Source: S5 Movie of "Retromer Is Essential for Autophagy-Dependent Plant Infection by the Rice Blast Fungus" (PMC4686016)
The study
The authors delete and GFP-tag parts of the retromer, a complex that sorts proteins at endosomes, and examine its role in the development of the fungus and in plant infection. Spores (conidia) germinate and form an infection cell called the appressorium.

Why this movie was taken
It is one of three matched movies of MoVps35-GFP (the others: the microtubule inhibitor MBC, and the DMSO solvent control). Here the cells were treated with latrunculin A (LatA), an actin inhibitor; the methods give 10 µM for 30 minutes, added at the hooking stage on hydrophobic plastic coverslips. Green is MoVps35, a core retromer protein, fused to GFP and driven by its own promoter, probably in the MoVPS35 deletion background. One panel, green channel only, spinning-disk confocal, 100x objective. The clock runs from 0.00 to 7.35 s, about 0.15 s per distinct frame. Scale bar 10 µm. No label says which cell part is which.

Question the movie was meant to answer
How does the MoVps35-GFP signal behave over a few seconds in cells treated with LatA?

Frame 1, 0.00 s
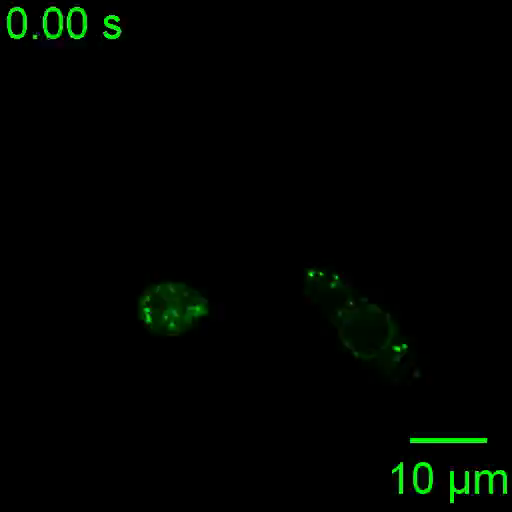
Retromer recycles membrane cargo. Its core, which includes Vps35, binds sorting receptors on endosomes and helps package them into tubules and vesicles bound for the Golgi, sparing them from degradation in the vacuole. In Magnaporthe without drugs, MoVps35 forms fast-moving puncta on late endosomes and along the surface of vacuoles (PMC7814966). In other filamentous fungi, early endosomes make long runs on microtubules, driven by kinesin-3 and dynein, while actin mainly supports endocytosis and short-range membrane remodelling (PMC4148197). LatA sequesters actin monomers so that filaments disassemble, and the movie therefore asks whether MoVps35 compartments still move without normal F-actin. The drug is already on board, so this is not a before-and-after view.

At the start, MoVps35-GFP is still concentrated on discrete puncta, as expected for retromer on endosomes, so actin disruption has not dispersed it into the cytosol. The elongated cell body, just over 20 µm long, is probably the conidium. Its brightest puncta cluster toward the two ends, and a faint ring about 6 µm across, dotted with weaker puncta, probably marks a large vacuole's membrane or the thin cytoplasm around it. The rounded cell, about 9 µm wide, is probably the young appressorium; it holds more puncta in a brighter cytosolic haze, with some gathered at its tapered side facing the conidium, perhaps where an unseen germ tube joins. A single frame cannot show whether any of these compartments are moving.

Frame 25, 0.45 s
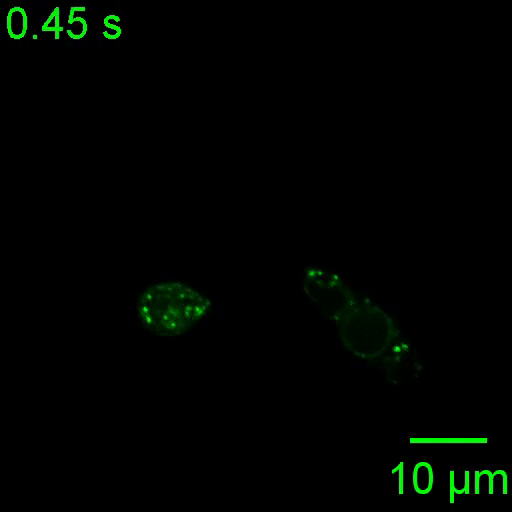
Most of the bright MoVps35 compartments hold their positions over this first half-second. The pair beside the large ring, the group at the conidium's far end and the puncta along the appressorium's outer edge all stay within a fraction of a micrometre. In *Ustilago*, early endosomes on microtubules run at roughly 2 µm/s, so a sustained run would cover nearly 1 µm in this time, and none of these bright puncta makes one. That does not show that LatA stopped them: many endosomes pause, and the interval is short. Fainter spots near the narrowing of the conidium differ slightly, but cannot be tracked securely.

The appressorium's haze resolves into many separate puncta, including a cluster in its tapered neck; this is mostly image compression clearing, not new retromer recruitment.

The conidium now shows faint outlines on both sides of the ring, matching the three-celled *Magnaporthe* spore. MoVps35 signal outlines a smooth, dim-centred body inside the middle cell, with faint cytoplasm outside it toward the neighbouring cells, so the ring is best read as the edge of a large vacuole. That fits MoVps35 puncta lining vacuoles in untreated conidia of this fungus (PMC7814966).

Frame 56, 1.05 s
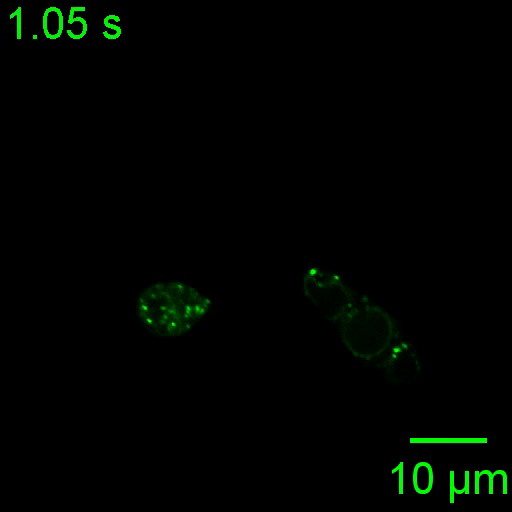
MoVps35 compartments now shift locally in both cells, so LatA has not frozen the whole population. In the conidial end cell beside the large middle cell, the bright pair becomes a short row as a third punctum stands out about 1 µm away and persists. At that cell's far edge another punctum shines at 0.90 s and has almost gone by 1.05 s, a flicker that suggests passage through the optical section or a quick move along the rim. At the opposite end, a small punctum beside the brightest one fades while the brightest becomes more compact. That could be fusion, close approach or departure from the focal plane; one optical section cannot separate these. Small puncta also become clearer where that end cell meets the middle cell.

In the appressorium, the outer-edge and neck groups stay in place, while puncta between them change relative brightness. Nothing yet makes a traceable run of several micrometres. Short, confined shifts fit tethered endosomes jostled by thermal motion or brief motor pulls. They probably need little F-actin, although this movie does not show how completely the filaments were lost, and only the DMSO control can show whether this mobility is normal.

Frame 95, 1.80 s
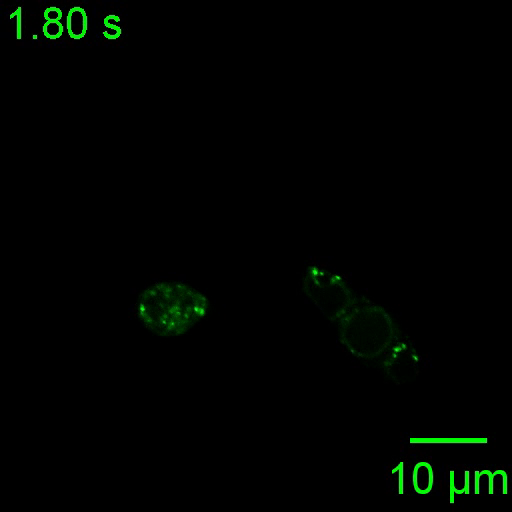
MoVps35 compartments keep rearranging over short distances despite LatA, and one begins to creep along the rim of a conidial end cell. In the cell with the short row of puncta, the far-edge site that shone at 0.90 s is occupied again at 1.35 s, so the punctum need not have jumped there from the row 2.7 µm away; a return into focus is likelier. Between 1.35 and 1.80 s it shifts about 0.7 µm along the rim of that cell's dark, probably vacuolar centre, toward the row. That is about 1.5 µm/s, close to a slow microtubule-motor step.

At the conidium's other end, the brightest compartment elongates, and by 1.80 s a smaller punctum is again distinct beside it. This weakens the earlier fusion possibility and favours close neighbours jostling, although fission remains possible.

In the appressorium, one of the two bright outer-edge puncta fades while the other stays. The neck puncta also regroup, leaving two bright, adjacent spots. Their crowding prevents secure tracking, so local motor-driven steps cannot be separated from thermal motion or focal drift.

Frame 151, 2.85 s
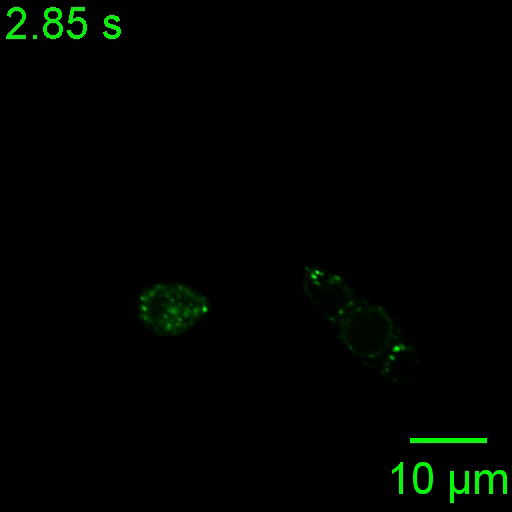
A MoVps35 compartment now probably runs along the edge of a vacuole with actin inhibited. In the conidial end cell with the short row, the far-edge punctum does not simply fade: at 1.95 s it is a stretched spot about 1 µm nearer the row along the rim, and at 2.10 s the row's outer neighbour is almost twice as bright, as if the two had met. The path is about 2 µm in 0.3 s, roughly 6 to 7 µm/s, faster than *Ustilago* endosomes, so a handover between compartments remains possible. The neighbour returns to its former brightness by 2.25 s, so lasting fusion is not supported.

Where the opposite end cell meets the middle cell, one elongated spot at 2.25 s becomes two by 2.40 s. One stays and the other moves along the septum toward the cell edge, about 1.3 µm by 2.70 s, or nearly 3 µm/s; fission or separation of neighbours would look alike. At that end cell's tip, the bright compartment resolves into several puncta by 2.85 s, and another shows at the extreme tip from 2.55 s.

In the appressorium, the outer-edge punctum dims abruptly around 2.10 s, and of the two neck puncta the one nearer the base dims, leaving the one at the neck's tip.

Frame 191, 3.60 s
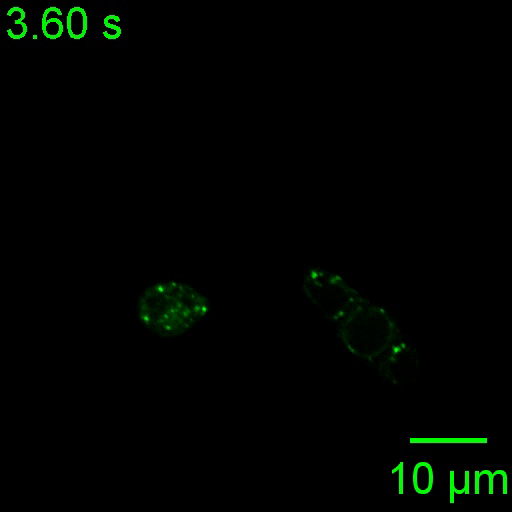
MoVps35 compartments stay mobile under LatA, and the appressorium may now show a directed move too. A punctum near the outer edge brightens at 3.00 s, and by 3.60 s the brightest spot lies about 1.5 µm farther along the periphery, a net 2 to 2.5 µm/s, about the speed of microtubule motors in *Ustilago*. A single run is uncertain, because at 3.15 s both the starting site and a site beyond are occupied, and at 3.30 s one bright spot lies between them, as if two compartments met. From 3.30 s that spot moves about 0.5 µm the same way.

Another edge punctum brightens from 3.30 s and then holds still, so moving and parked compartments probably coexist. The neck tip again carries two adjacent puncta.

In the conidium, a punctum stands out on the middle cell's vacuolar rim from 3.00 s and stays. The tip-side cluster tightens into one dominant spot by 3.45 s, and the extreme-tip punctum is lost. Its separation was therefore reversible, favouring jostling neighbours over fission. At the other end, the row's third member dims to less than half, leaving the bright pair dominant beside the middle cell; signal across the conidium also declines slowly, probably through bleaching, so dimming need not mean retromer loss.

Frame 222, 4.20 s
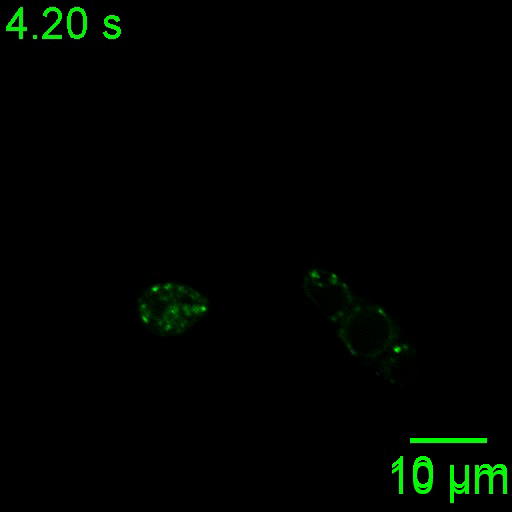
MoVps35 compartments probably still make directed moves with actin inhibited, now along the rim of the middle cell's vacuole. A faint spot at 3.60 s is followed at 3.75 s by a bright punctum about 1.7 µm from the existing one, on the side away from the appressorium. The gap narrows at 3.90 s, and by 4.05 s one elongated spot remains. If this is one endosome, it covered about 1.2 µm in 0.3 s, or 4 µm/s, fast but plausible for microtubule motors. It could then have docked or fused with its neighbour, although fading out of focus would look similar.

In the appressorium, the edge punctum that had advanced along the periphery now drifts back about 0.6 µm, so its earlier move was not sustained transport in one direction. Neck puncta line up along the axis behind the bright tip spot, perhaps following a shared track. The bright punctum beside the middle cell stays put, so parked compartments persist. At the septum, two puncta stay in place but dim by more than half in some frames, mostly between 3.90 and 4.05 s, before the softer image at 4.20 s; loss of focus is likelier than retromer loss.

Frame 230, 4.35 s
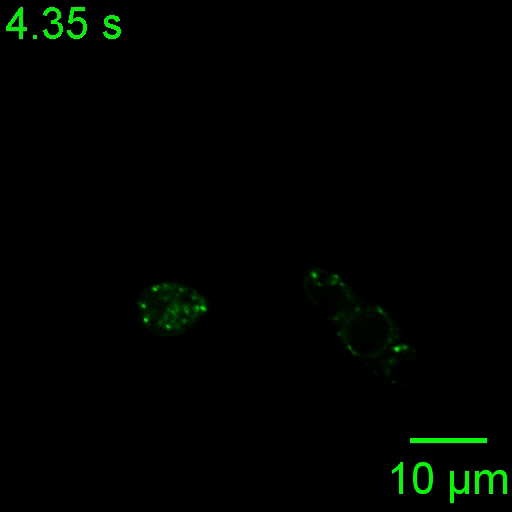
MoVps35 compartments mostly hold their places over this single 0.15 s step, as expected when even a 2 µm/s run would cover only about 0.3 µm. The punctum on the middle cell's rim, on the side away from the appressorium, remains one spot where the candidate run ended. That fits docking there, but does not establish fusion.

Beside the middle cell, the bright parked punctum keeps its position while its faint neighbour brightens and the two nearly touch, so the pair again looks like close endosomes jostling or changing focus. On the rim facing the appressorium, the brightest part of an elongated signal shifts by under 1 µm; this could be a short move or two unresolved compartments changing brightness.

In the appressorium neck, the axial streak resolves into separate puncta behind the tip spot, supporting a row of endosomes rather than one tubule. In the end cell nearest the appressorium, the tip compartment brightens again, whereas the two puncta at the septum blur into one weak spot, so the change differs from place to place and is not a general return of signal.

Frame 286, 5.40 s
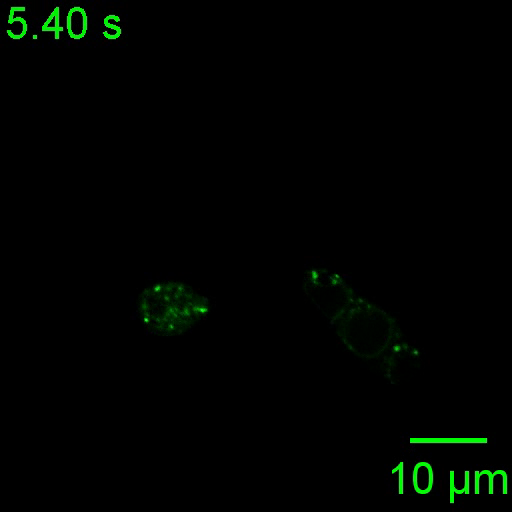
MoVps35 compartments can still make short, fast moves with actin inhibited, and the clearest candidate yet is in the conidial end cell farthest from the appressorium. The neighbour of the parked bright punctum stretches away at 4.50 s, and by 4.65 s a separate punctum lies near the far edge, where it stays through 5.40 s. If this is one endosome, it moved roughly 1.7 µm in 0.3 s, between 5 and 6 µm/s. That exceeds the *Ustilago* rate, so a handover between two compartments remains possible, especially as a faint spot reoccupies the starting site. It retraces outward the same rim that a punctum followed inward at 1.80 to 2.10 s, which suggests a preferred path along this probable vacuole.

In the appressorium neck, two adjacent puncta become a short axial streak. Close packing, fusion or a retromer tubule would look alike here.

On the middle cell's rim, the spot where the earlier candidate run ended stretches by 4.65 s and gives way to two puncta that lie about 2.2 µm apart at 4.80 s and 2.8 µm apart at 4.95 s, then weaken. Their parting argues against a stable fusion or dock and fits two compartments that met and separated.

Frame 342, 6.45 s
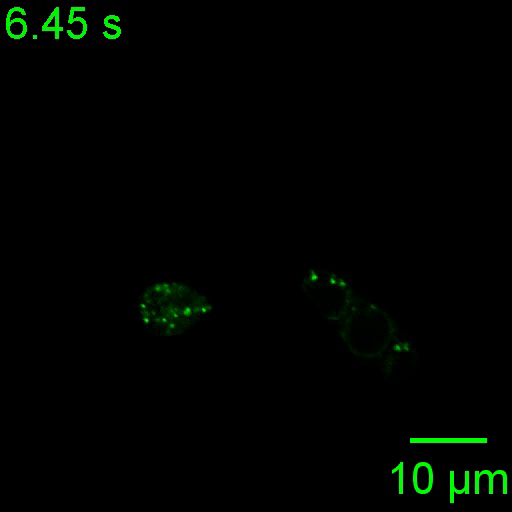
MoVps35 compartments still separate and regroup within 1 to 2 µm under LatA, and one has probably reversed direction. In the conidial end cell farthest from the appressorium, the far-edge punctum holds until 6.30 s, edging slightly inward, but is gone at 6.45 s, when the faint neighbour of the parked punctum is about twice as bright. A return would cover about 1.1 µm within 0.15 s, more than 7 µm/s, well above known endosome speeds in *Ustilago*. It would be the third passage over this rim, inward, outward and inward again. Back-and-forth motion would suit endosomes switching between opposing microtubule motors, but loss of focus at one site and gain at the other would look the same.

In the end cell nearest the appressorium, a compact cluster becomes two puncta about 1 µm apart along the periphery by 5.85 to 6.00 s and about 1.3 µm apart by 6.45 s, through fission or separation of neighbours.

In the appressorium, the neck streak breaks into puncta, favouring packed endosomes over a tubule. A bright punctum appears at the neck's base by 5.85 s, where fainter ones lay, and is still there at 6.45 s, perhaps through clustering or entry into focus.

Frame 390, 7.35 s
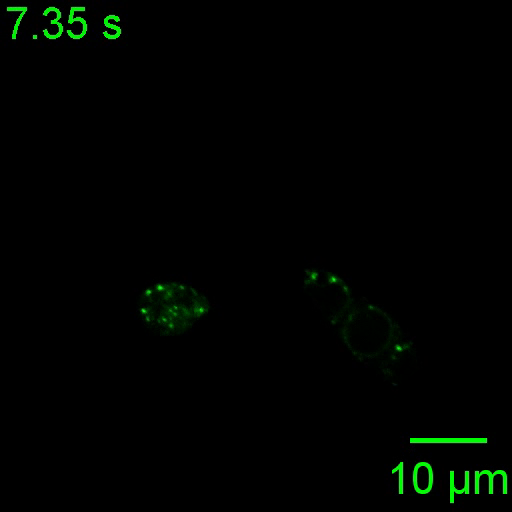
MoVps35 compartments remain punctate and locally mobile under LatA to the end of the movie. In the end cell nearest the appressorium, the weaker of the two neighbouring puncta drifts away along the periphery between about 6.60 and 7.05 s, widening their gap from roughly 1.5 to 2.1 µm. That is about 1.5 to 2 µm/s, so a slow microtubule-driven step is plausible, though the punctum is faint.

In the appressorium, the neck-base punctum shrinks at 6.60 s and has largely faded by 6.90 s as the tip spot brightens. It may have moved towards the tip, or simply left focus. Two puncta that stand out at the outer periphery by 7.20 s probably reflect focus changes. In the farthest conidial end cell, the parked punctum persists while its neighbour dims and a weak third punctum shows again below it.

The conidium has lost over 40% of its signal since the first half-second and the appressorium about 30%, a steady decline that is probably bleaching, so faint puncta that vanish late need not have lost retromer. LatA thus left retromer puncta and short motions, suggesting that neither strictly needs intact F-actin. No run exceeds a few micrometres, and microtubule dependence cannot be judged from this movie.

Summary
Retromer gathers on endosomes and recovers membrane cargo before the vacuole can degrade it; in untreated *Magnaporthe*, MoVps35 marks late endosomes and the surface of vacuoles (PMC7814966). Here, with LatA already applied, MoVps35-GFP stayed on discrete puncta from 0.00 to 7.35 s in the probable appressorium and three-celled conidium, where faint signal also outlined large, probably vacuolar bodies. Many compartments were parked: one beside the middle conidial cell remained near the same place throughout. Others shifted, separated or regrouped within 1 to 2 µm, often along these rims. The best candidate moves share one rim in the end cell farthest from the appressorium: inward at 1.80 to 2.10 s, outward at 4.35 to 4.65 s and inward again at 6.30 to 6.45 s. On the middle cell's rim two puncta met at 3.75 to 4.05 s and parted again at 4.65 to 4.95 s, and at a septum one punctum left another at 2.25 to 2.70 s. Appressorial neck puncta repeatedly packed into a streak and dispersed. Focus changes or handover between compartments could mimic some of these events, the fastest exceed known fungal endosome speeds, and no run exceeded a few micrometres. Overall signal fell by 30 to 45%, probably through bleaching.

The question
Partly answered. Over 7.35 s in LatA, MoVps35-GFP remains punctate, with parked compartments alongside others that move locally; 1.80 to 2.10, 3.60 to 4.05, 4.35 to 4.95 and 6.30 to 6.45 s hold the best candidate moves. Neither localisation nor short motion therefore appears to need normal F-actin strictly, provided the drug worked. In the matched DMSO movie the puncta also line vacuole-like bodies and are mostly parked with short local shifts, and the pattern rearranges no faster than here: after 1.5 s it correlates with itself at about 0.69 in LatA and 0.78 in DMSO for the conidium, 0.55 and 0.70 for the appressorium. LatA thus shows no sign of slowing movement. In MBC the conidium is slightly steadier than in DMSO (0.81) but the appressorium is not (0.51), so microtubule dependence is not settled. With one cell of each type per treatment, and different brightness and noise, these numbers cannot establish that LatA changes speed. This movie has no pre-drug frames or actin marker.

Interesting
1. The end cells hold the bright MoVps35 clusters, whereas the middle cell shows mostly a thin vacuolar rim with weaker puncta. The DMSO and MBC conidia carry bright puncta around the middle cell's vacuole too, so this is not a general rule; it could be this focal plane, this cell or the drug. I am fairly sure of the pattern here, but not of its cause. Z-stacks of many conidia with vacuole and septum markers would test it.

2. One compartment stays beside the middle cell while a neighbour seems to travel to the far edge of the end cell and back along the same vacuole rim. This could be tethering, with motors pulling a partner both ways, or movement guided by the vacuole surface. The parking is fairly certain and the repeated path likely, but the identity of one shuttling compartment is not, because the steps reach 6 to 7 µm/s. Faster volumetric tracking with microtubule, vacuole and endosome markers, plus kinesin-3 or dynein mutants, would help.

3. Puncta persistently gather in the appressorial neck. It could be a sorting or traffic hub, or simply narrow cytoplasm. Enrichment is moderately sure, function is a guess. Photobleaching the neck and comparing punctum density with a cytosolic marker, with and without LatA, could separate these.

